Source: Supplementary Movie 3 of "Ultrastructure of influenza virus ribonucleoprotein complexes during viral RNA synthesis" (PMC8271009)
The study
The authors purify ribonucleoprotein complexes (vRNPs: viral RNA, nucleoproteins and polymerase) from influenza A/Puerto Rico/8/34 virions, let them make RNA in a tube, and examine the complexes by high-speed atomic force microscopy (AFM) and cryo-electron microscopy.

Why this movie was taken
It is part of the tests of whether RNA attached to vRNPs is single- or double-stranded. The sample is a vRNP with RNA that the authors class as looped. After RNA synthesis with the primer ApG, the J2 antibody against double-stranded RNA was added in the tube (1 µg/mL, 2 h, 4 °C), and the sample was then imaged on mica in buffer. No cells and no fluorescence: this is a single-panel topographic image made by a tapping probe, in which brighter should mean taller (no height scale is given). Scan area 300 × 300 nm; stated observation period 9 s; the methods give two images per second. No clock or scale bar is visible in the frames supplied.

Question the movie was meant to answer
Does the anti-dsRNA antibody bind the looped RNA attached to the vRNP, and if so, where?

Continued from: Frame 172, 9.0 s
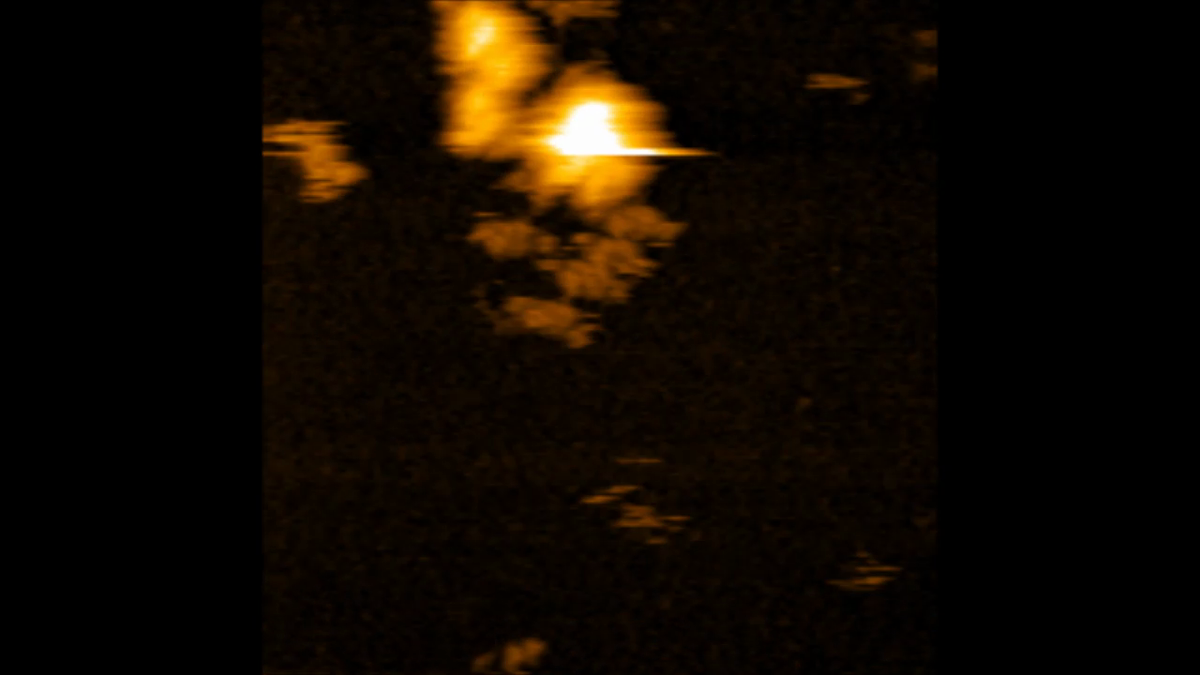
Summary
Influenza's vRNP is a helical rod of viral RNA coated in nucleoprotein; its polymerase can copy the RNA from an ApG primer. RNA synthesis and J2 incubation preceded imaging, so the movie shows their product moving on mica, not synthesis or a binding event. The ridged rod lies beside a taller compact mass, probably deformed vRNP; vRNPs carrying looped double-stranded RNA are known to lose their helical form [PMC12548412]. Rod and mass press closest from 2.6 to about 4.7 s and part again to a shallow contact or narrow gap from 6.8 s. Below the mass, low bulky units persist throughout and resolve into four, most clearly at 5.8 s. They exchange contacts: a gap opens at 4.7 s, when the outermost unit briefly carries a tall spot, partly closes at 5.3 s, and a bridge forms at 7.4 s, breaks at 7.9 s, re-forms at 8.4 s and thins at 8.9 s. A thin strand, probably RNA, is faint at 0.5 s, clear from 1.1 to 5.8 s apart from weaker scans, a faint arc at 6.3 s and only intermittently visible afterwards. Mobile particles come and go nearby. The movie holds 18 different scans; the 9.0 s image repeats 8.9 s.

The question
Probably yes: J2 appears to bind looped RNA just below the compact mass, rather than coating the ridged rod. The units have roughly antibody size and flexible outlines in all scans, and at 4.2 and 5.8 s the strand runs between the outermost unit and the separate piece, as RNA carrying protein at intervals would. The study's antibody-free movies support this: looped RNA there is a thin strand, about 100 nm across as a loop, with no comparable crowd of units. With antibody on structured RNA (Movie 4), taller spots of similar displayed height sit on a much lower lace. J2 ignores single-stranded RNA and needs about 14 base pairs for robust binding [PMC12816604], so binding would mean some duplex. However, no unit shows a recognisable antibody shape, those comparisons are different complexes, and isolated particles of similar height also occur without antibody. The strand's upper join is uncertain, and no continuous link from these units to the mass can be traced. The movie cannot show whether any duplex is product paired with template or a self-folded strand.

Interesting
1. The rod bends and recovers. Its far portion is about 16 nm from its start by 4.2 s, of which slow drift explains about 5 nm, and the rod is nearly straight again by 7.4 to 8.4 s. Its contact with the mass is closest at 4.2 to 4.7 s, when the bend is large, and loosens as it straightens. This could mean a flexible joint in the nucleoprotein helix. Confidence is moderate, since the probe may push it. Test: vary tapping force, and compare vRNPs before and after synthesis.

2. A second low patch of the same height as the units lies at the scan edge beyond the mass. A faint thread about 9 nm long joins it to the mass in roughly half the scans, clearest from 0.0 to 1.1 s and at 2.1, 4.2 and 5.3 s. It may be another stretch of RNA carrying protein, and the closest the movie comes to showing RNA reaching the vRNP. Confidence is moderate that the thread is real, low about its identity. Test: move the scan area to include the whole patch, and add RNase III.

3. Some isolated particles, including the one farthest below the vRNP, also last 9 s with no visible RNA, and the large one beside the rod is taller than the units, so probably not a lone antibody. Mica alone may therefore hold protein, which weakens persistence as evidence for tethering. Confidence is high that they persist, low about their identity. Test: image J2 alone, a control antibody, and RNase III-treated samples.

4. A pit about 5 nm wide in the central unit is clear at 0.5, 1.1 and 3.7 s and recurs, shallower or narrower, at the same place in several other scans. A space that returns to one place suggests a lasting arrangement, between antibody arms, between antibodies or inside a small RNA loop. Confidence is moderate that it is real, low about its cause. Test: use J2 Fab fragments and faster, smaller scans.

